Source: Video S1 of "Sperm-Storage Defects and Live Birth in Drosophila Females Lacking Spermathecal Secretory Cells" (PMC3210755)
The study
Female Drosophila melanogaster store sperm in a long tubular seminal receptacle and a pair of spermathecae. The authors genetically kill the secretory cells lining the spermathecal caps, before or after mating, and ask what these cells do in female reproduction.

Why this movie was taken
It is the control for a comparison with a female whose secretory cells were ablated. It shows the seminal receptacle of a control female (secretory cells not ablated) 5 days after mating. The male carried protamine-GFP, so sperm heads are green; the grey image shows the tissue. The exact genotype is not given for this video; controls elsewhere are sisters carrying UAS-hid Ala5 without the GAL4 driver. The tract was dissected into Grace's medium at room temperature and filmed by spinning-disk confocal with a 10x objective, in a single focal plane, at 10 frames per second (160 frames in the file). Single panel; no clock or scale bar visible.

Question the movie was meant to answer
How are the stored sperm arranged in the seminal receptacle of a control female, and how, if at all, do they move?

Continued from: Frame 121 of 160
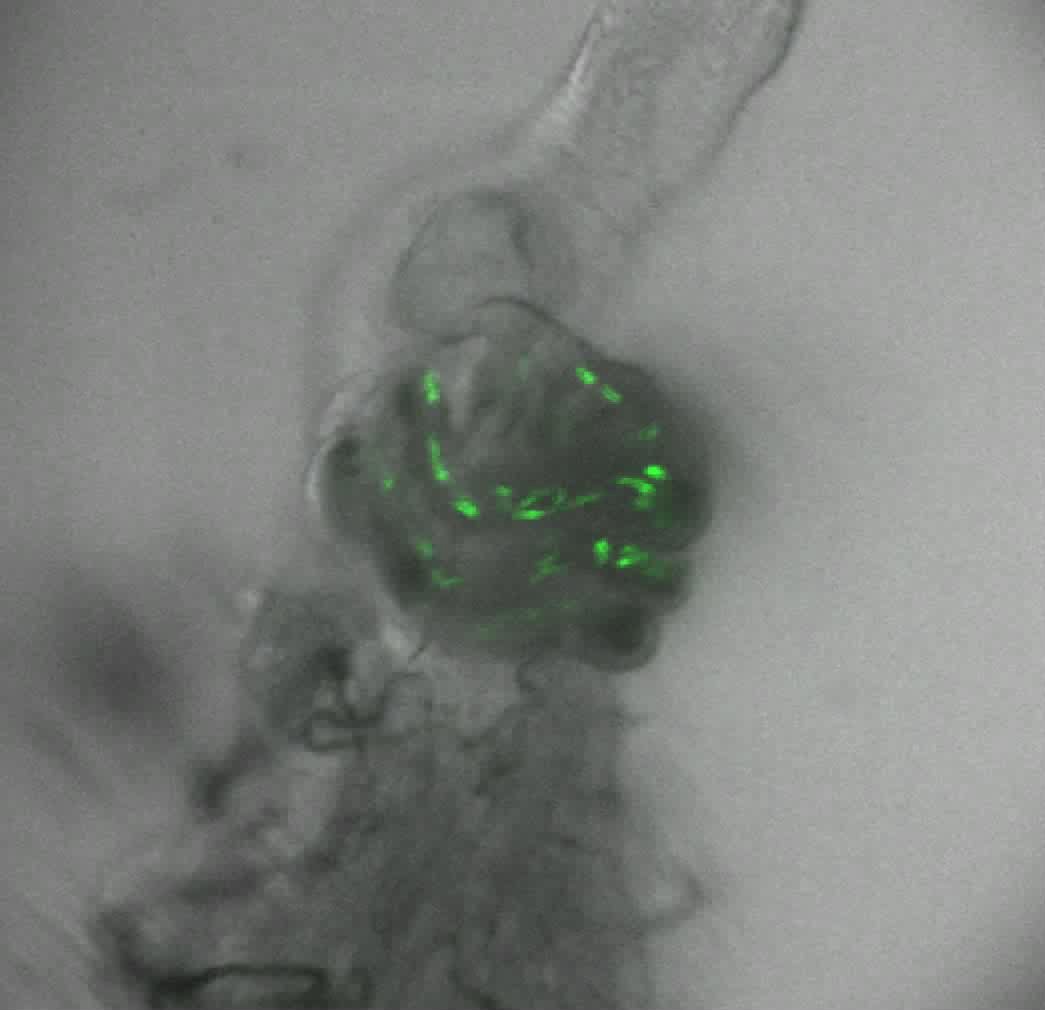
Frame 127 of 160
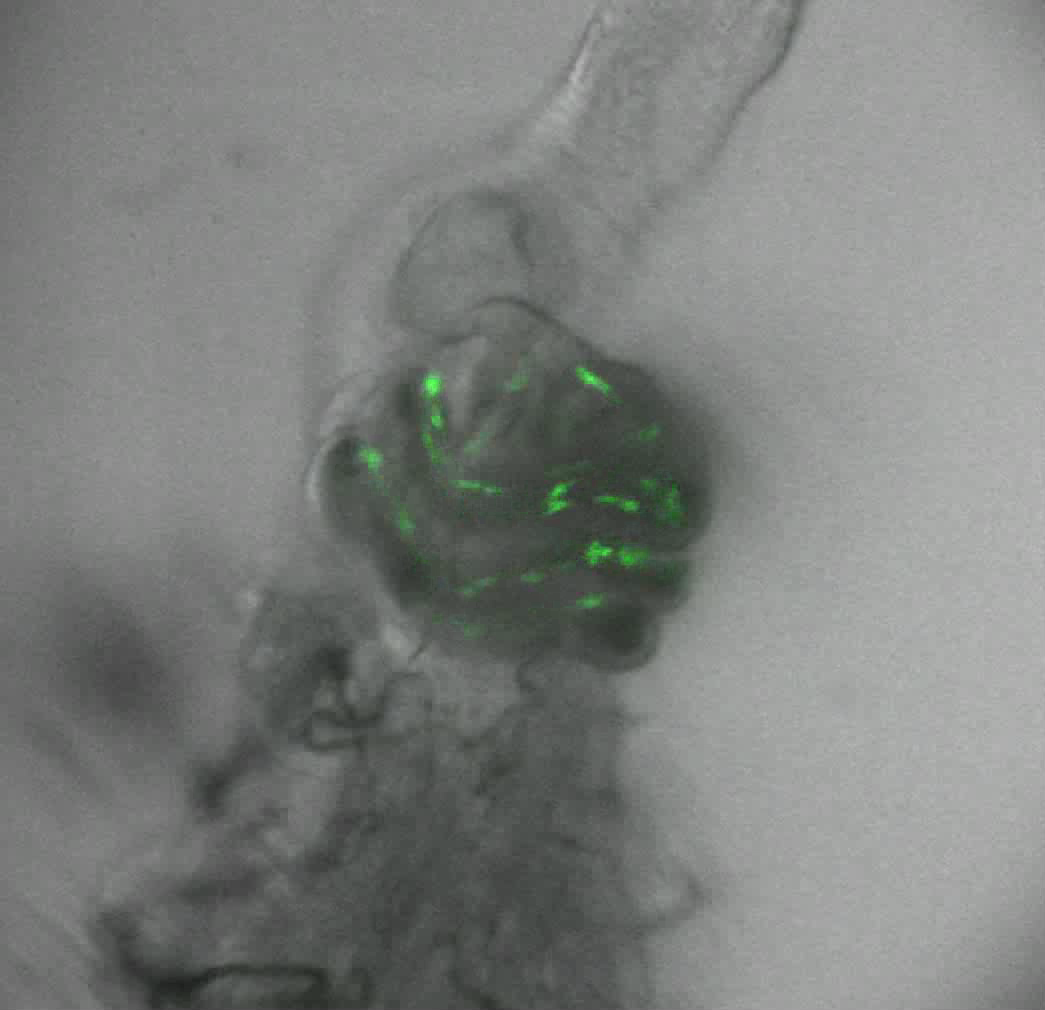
The outer stream now divides, while the inner jam clears by splitting. In the outer limb, the uppermost head climbs toward the oviduct side throughout. Heads nearer the bend first move down, at least one probably passing on into the lower loop, before another appears to climb over the last 0.3 s. Lower-loop heads move steadily toward the bend in a thin line, against that descending head. Nearest the uterus, a head glides oppositely, toward the flank.

The stalled inner sperm resume: the leading head rounds the turn, and those above close up against a nearly stationary head in the inner limb. Behind them, the ragged middle-loop patch parts. Slender heads continue toward the turn, while others bunch and drift back toward the flank. This again looks like neighbouring tails pushing in different directions; untangling probably helped free the jam.

The lower flank group reshapes without leaving, and flank heads fading beside it may have lost focus. Opposed runs inside single limbs favour tail beating, and no export is evident.

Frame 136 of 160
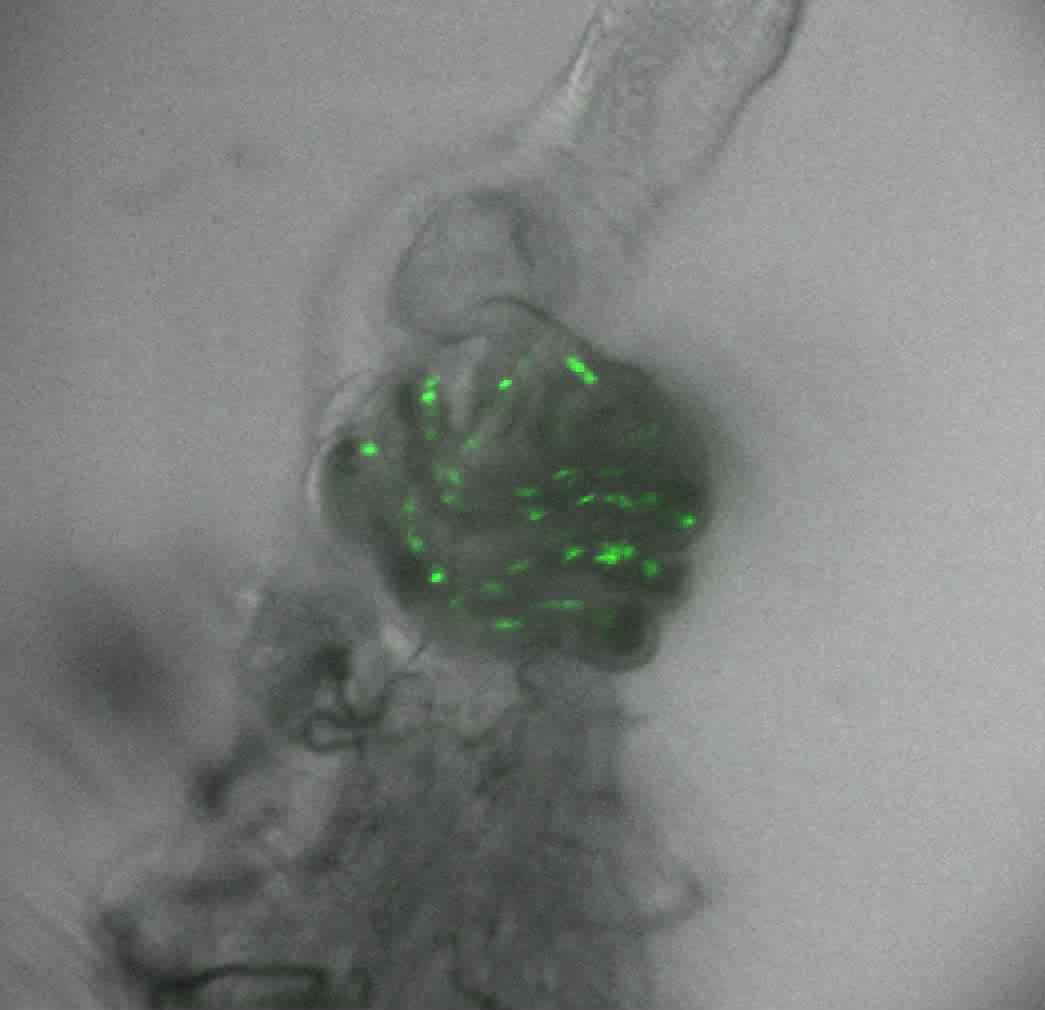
The outer stream surges toward the oviduct side, then falters. Over the first 0.6 s, lower-loop sperm glide steadily around the bend into the outer limb, while the uppermost head there slips back. That head then climbs again, just as those below it settle toward the bend. Sperm within one limb are therefore still not moving as a unit, which fits separately beating tails better than bulk flow.

The lower flank group, long almost stationary, stretches into a chain, and some heads advance toward the bend. It therefore seems to be a loose jam that can feed the stream.

In the middle loop, heads pass one another in opposite directions. At first a file from the flank moves toward the turn, and the bunch that had drifted backward draws out into slender files. Over the last 0.5 s, one head runs on to the turn, while another on the opposite side of the lumen moves from the turn toward the flank. Front heads of the drawn-out bunch also start toward the flank. Bulk flow or a squeeze would not readily carry neighbours past each other, so this is among the clearest signs of self-propelled sperm.

On the oviduct side, one compact spot separates into two heads, with little travel. No export is evident.

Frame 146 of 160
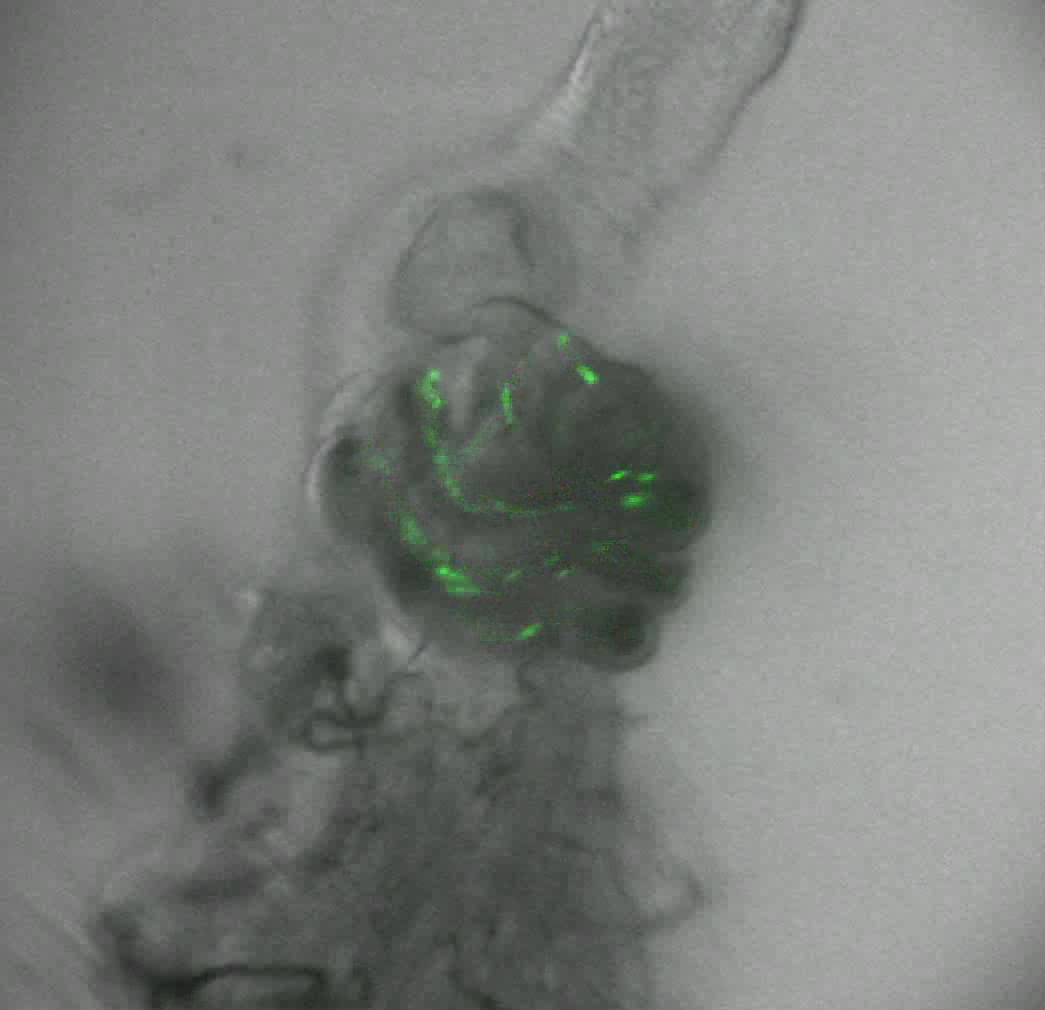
The loose jam in the lower loop now empties into the outer stream, supporting the idea that it was a holding group rather than permanently tangled sperm. Its heads draw out into a bending chain that, by mid-interval, reaches almost to the bend. Within a second the flank is sparse, and heads crowd at the bend and into the outer limb. Progressive release as tails fall into step could produce this chain, whose bends probably reflect the flexing of unlabelled tails.

The inner sperm part in the middle loop. One head runs to the turn and a few others linger in a thin line behind it, but those ahead glide two to three head lengths toward the opposite flank over about 0.8 s and collect there. The flank end of this group has therefore reversed while the turn end has not. Nearest the uterus, heads glide toward the flank.

On the oviduct side, one of the paired heads creeps steadily away from its fixed neighbour, and another turns lengthwise and edges inward. The long-still outer-edge head fades, probably out of focus. Sperm separating within one loop again favour tail beating; export is not evident.

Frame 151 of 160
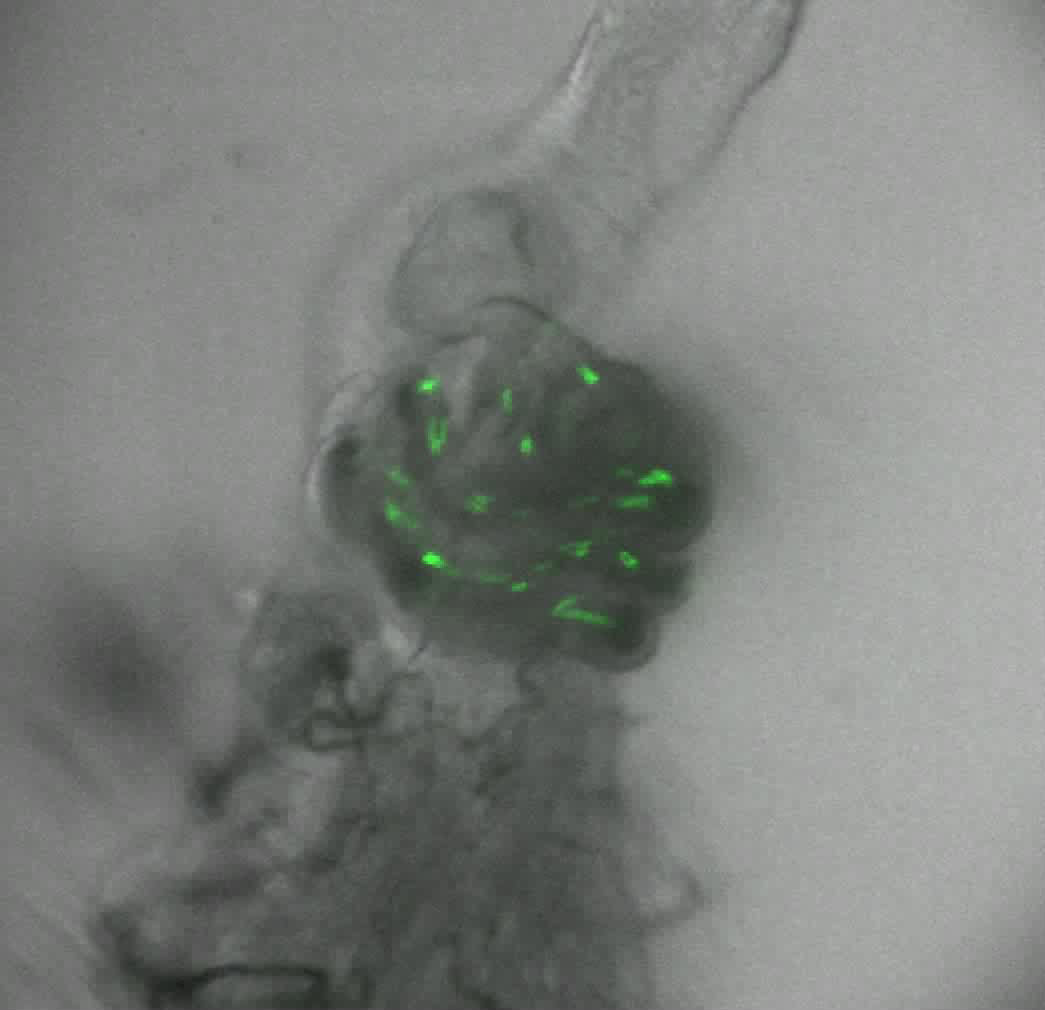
The reversal of the inner sperm now reaches the turn, while the outer stream keeps its course, so the two groups remain separately driven. Sperm gathered in the inner limb slide about a head length down toward the turn over 0.5 s, heads at the turn move into the middle loop, and those already at the opposite flank edge outward. Because the flank end turned first, the switch probably passed along neighbouring tails rather than striking all of them at once.

Outer sperm still round the bend and climb toward the oviduct side, though the brightest head moves only about a head length. Fresh heads come into view at the flank end of the lower loop and move toward the bend, so that sparse stretch is being resupplied. Nearest the uterus, a head runs toward the flank, slows, then ends in a V with a second slender head, probably a neighbour entering focus.

On the oviduct side, one of a pair pulls inward, quickly then slowly, while its partner stays put. Such differences between neighbours fit tail beating, and no sperm visibly leave.

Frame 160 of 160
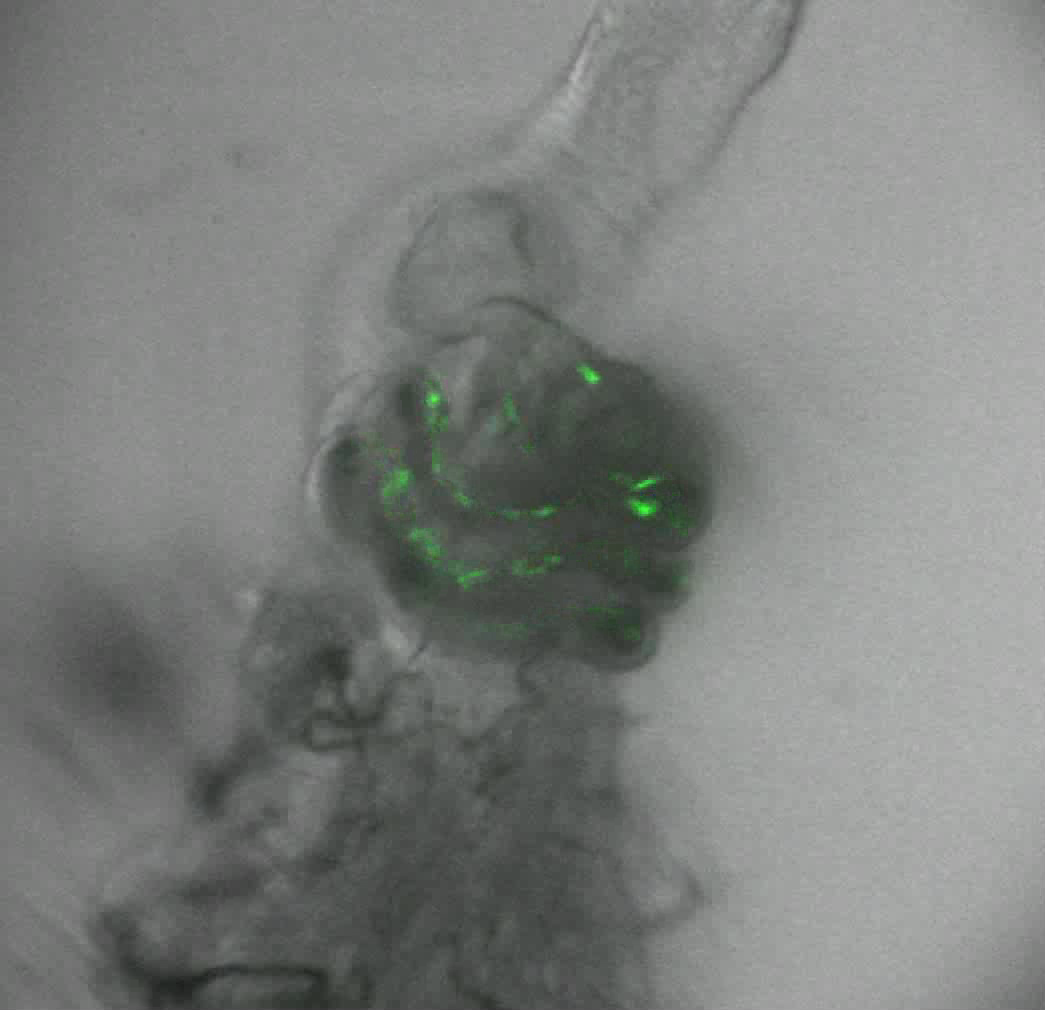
The inner stream keeps its latest direction while sperm jam ahead of it. Heads in the inner limb draw out into a thin file around the turn, and one ahead glides steadily toward the opposite flank for 0.9 s. Sperm already there pack into a bright knot, which loosens slightly at the end, probably as beating tails shuffle the heads.

The outer stream still runs toward the bend, leaving its flank end sparse. The bright head at the bend holds for about 0.4 s, then climbs one to two head lengths into the outer limb, while the heads above it falter and seem to turn back down. Nearest the uterus, a head runs oppositely, toward the flank. On the oviduct side, two heads stay put and the one that pulled inward fades, probably out of focus.

Over 16 s, this control's stored sperm lie along the lumen and shuttle in local, reversible groups, with neighbours often parting, meeting or passing. Tail beating explains this best, but unlabelled tails leave that inferred, and wall contractions were not recorded; release was not seen.

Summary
The seminal receptacle, a narrow, coiled, blind-ended tube, stores sperm that remain motile five days after mating. Protamine-GFP marks only their heads, which lie in files along the lumen. Within 1.2 s heads had shifted, and by 2.2 s adjacent limbs carried opposed streams. Groups then ran for about one to several seconds, stalled and reversed on separate schedules. The outer stream turned by about 3.5 s, again near 7 s and near 10 s, and then divided from about 12 s. The inner stream began to part near 4 s, turned back into the inner limb by 6 s, split at its turn by 7 s, converged on that turn near 8–9 s and again near 11 s, jammed by 12 s, parted in the middle loop from about 13 s, and reversed at the turn by 15 s. Jams loosened and fed later runs, while a few heads on the oviduct side hardly travelled. Neighbours parted, met and even passed one another in one loop, so reversible tail beating is the likeliest drive, with close-packed tails probably coordinating neighbours. The tails were not seen, and the tissue picture appears to be one still image, so wall contraction cannot be judged. No release was evident over 16 s.

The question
In this control, sperm heads lie mostly parallel to the lumen, in files up to several abreast that follow the coils (clear in frames 1, 76, 121 and 160). They move actively in local groups that shuttle back and forth; frames 16–31, 41, 61–76, 106–127 and 131–151 show the runs, partings and reversals. Steady runs covered about half a head length per 0.1 s, and the fastest more than one. A few heads barely move.

The movie answers clearly that sperm in the focal plane are aligned and motile. It answers only partly how they move, because tails are unlabelled, the wall is not filmed live, and one plane hides much of the coil, preventing full counts or tracking. It cannot show what secretory cells contribute; that needs the ablated female and replicates.

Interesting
1. Inner and outer streams reverse separately; within a stream, neighbours often turn in succession, yet some part or pass (frames 41, 61–76, 131–136, 146–151). Packed tails may synchronize by contact or shared fluid. I am confident of the reversals, moderately so of their independence, and unsure of the mechanism. In other work, sperm in this tract soon after mating swam almost entirely tail-first (PMC3098850), so labelled tails would show whether a reversal is a change of beat. Fast multi-plane imaging and receptacles holding fewer sperm would test whether coordination depends on density.

2. Lower-loop sperm jam near the flank for seconds, then draw out into a moving chain (frames 91–146). Jams could limit how many sperm reach the exit together. The loosening is fairly certain; any role in release is a guess. Tracking tails and heads through ovulation would test it.

3. Some oviduct-side heads stay nearly in place while others stream (frames 1, 31, 121, 160). They could be tethered, entangled or weakly motile, though different heads may have occupied the site. My confidence in any one cause is low. Photoactivated single heads, tail labels and a viability dye would separate these possibilities.

